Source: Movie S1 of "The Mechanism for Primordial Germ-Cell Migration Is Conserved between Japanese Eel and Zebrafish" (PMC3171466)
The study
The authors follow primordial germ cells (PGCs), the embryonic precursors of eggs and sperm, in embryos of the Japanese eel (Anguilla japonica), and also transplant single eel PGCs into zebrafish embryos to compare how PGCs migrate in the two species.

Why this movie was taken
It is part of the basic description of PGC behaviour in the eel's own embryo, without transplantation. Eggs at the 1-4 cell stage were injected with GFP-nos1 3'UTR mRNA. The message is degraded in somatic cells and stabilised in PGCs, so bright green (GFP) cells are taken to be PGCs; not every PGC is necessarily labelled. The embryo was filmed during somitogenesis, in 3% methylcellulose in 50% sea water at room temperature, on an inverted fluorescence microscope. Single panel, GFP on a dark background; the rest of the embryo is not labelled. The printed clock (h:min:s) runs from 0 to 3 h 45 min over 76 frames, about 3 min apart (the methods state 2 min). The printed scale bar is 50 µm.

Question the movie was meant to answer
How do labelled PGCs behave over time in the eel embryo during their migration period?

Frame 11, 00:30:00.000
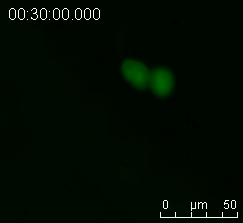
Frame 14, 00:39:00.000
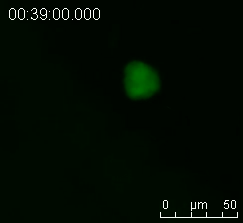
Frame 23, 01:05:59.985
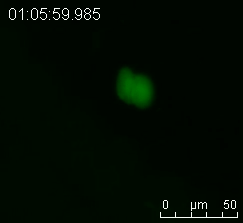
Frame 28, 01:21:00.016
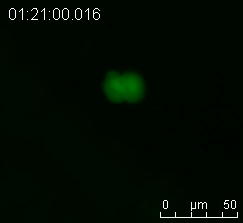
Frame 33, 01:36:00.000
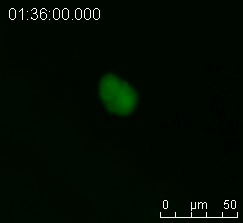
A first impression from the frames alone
Two initially separate PGCs meet and then stay in contact for about 195 min while remaining motile. Seen: the cells start about 30 µm apart, touch by 30 min and never separate again up to 225 min. They keep changing shape and sliding, and the returning seams and notches argue against fusion. Known: zebrafish PGCs mostly migrate individually and can part after touching, with clustering mainly at the gonad. Inference: eel PGCs may adhere to each other during the migration period, or both may be held in one narrow tissue space. Either could mean collective arrival in this species. One pair cannot show how common this is.

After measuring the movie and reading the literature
Eel germ cell pair stays together, as published
In one film, two eel germ cells come together after about half an hour and stay together, still changing shape, until the film ends, which is the clumping behaviour the authors published this movie to show.

What cannot be tested comes first: this is one pair in one film, at one focal plane, without membrane or somatic label, and nothing perturbs adhesion. The cause of the behaviour is therefore open.

The first reader's observation holds. Two labelled eel germ cells begin with centres 31 µm and edges 16 µm apart; the gap closes over 24 minutes and the outlines join at 27-30 minutes. They form one outline in 66 of 66 later frames, at least 195 minutes, cut off by the end of the film. No frame is repeated.

Is it true contact? The right-hand cell comes into focus as it approaches. The joint area is smaller than two in-focus cells in 61 of 63 frames at one threshold and 54 of 63 at another, which fits pressing together but also overlap in depth. Against certainty, pasting the separate cells together shows that gaps of roughly 2.6-4.5 µm would already look closed. Two bright cores return in 37 of 67 frames, including the last four, with recurring notches, which argues against fusion. An unexplained brightness rise of up to 25% is probably focus. Close apposition is likely; adhesion is inferred, and confinement in a shared tissue space remains a serious rival.

"Motile" needs care. The pair changes shape throughout, but its 83 µm path is largely shared with its surroundings. A faint streak travels a similar distance and the tissue edge advances at 0.27 µm/min against 0.36 for the pair. The remainder is 0.09 or 0.17 µm/min depending on the reference. Own migration is neither shown nor excluded.

The other two movies contain no second eel germ cell, so repetition cannot be tested: 0 of 2.

The source paper reports the finding outright. The movie's legend says two germ cells coalesced tightly with the appearance of almost a single cell. The text and Fig. 2H describe clumping and later separation with unchanged number, and the discussion proposes germ cell-germ cell interaction and raises E-cadherin. Table 3 lists it as an eel-zebrafish difference and Fig. 4's legend repeats it; Fig. 3 shows only transplants. The collective-arrival idea is not favoured, since the cells later spread out.

Beyond the source, zebrafish germ cells at the gonad stay in contact for 109 minutes against 34 with the gut, so prolonged contact is known in kind. What is left here is a minimum duration for one pair and a caution about tissue drift.

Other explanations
(1) Both cells held in one narrow tissue space, without specific adhesion, as main cause: about 30%. For: surrounding tissue moves with the pair and is unlabelled. Against: compact notched apposition persists through repeated shape change. The S3 neighbour changes are weak evidence, being another host. Not separable here. 
(2) Stacked at different depths without touching: about 8%. For: initial focus difference, area below two cells also fits overlap. Against: focus converges; seams and side-by-side frames recur for over 3 h. 
(3) Fusion: about 2%. For: 30 of 67 frames lack two cores. Against: 37 of 67 have them, including the end; the paper reports unchanged number after separation. 
(4) Reuniting sisters of one division: about 5% and untestable, because the film starts with two cells; compatible with adhesion. 
(5) Frozen frames or saturation: under 1% (0 of 75 identical pairs; blurred peaks 83-125 of 255).

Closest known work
Nearest: PMC3171466 (opened; the source), same event in the same movie. Left as new: only a minimum duration for one pair (195 min) and a caution on tissue drift. 
PMC4837475 (opened): zebrafish PGCs at gonad clustering touch each other for 109 min against 34 min with the gut and can part after contact. Same: prolonged PGC-PGC contact while motile. Differs: zebrafish, at the gonad, many cells. 
PMC8260996 (opened): zebrafish review, low-adhesion migration with E-cadherin lowered at onset; no eel coalescence in passages read. 
PMC12967139 (opened): zebrafish PGC motility falls as adhesion transcripts rise. 
PMC3914811 (opened): sturgeon PGCs; no coalescence in the passages read. 
PMC12998503 (opened, passages only): mouse; no PGC coalescence in those passages. 
PMC7479147 (abstract only): Drosophila PGC cluster dispersal. 
No other eel PGC paper was returned.

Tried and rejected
Fusion: not supported, given cores in 37 of 67 frames. A first split test was contaminated by background and redone inside the outline. The outline-gap test ran for frames 1 and 5 but failed for frame 9. Sustained one-way rotation: the axis swings both ways and is ambiguous when round; a search for rotating germ cell pairs matched nothing. Directed collective migration: not shown, since background moves along. The streak tracker locked onto the cell in frames 3-9 and was near noise in 53-55; those were not used. Contact times in S3: thresholded neighbours jump as red cells fade and merge, and the first frame gap is 78 min, so none quoted.

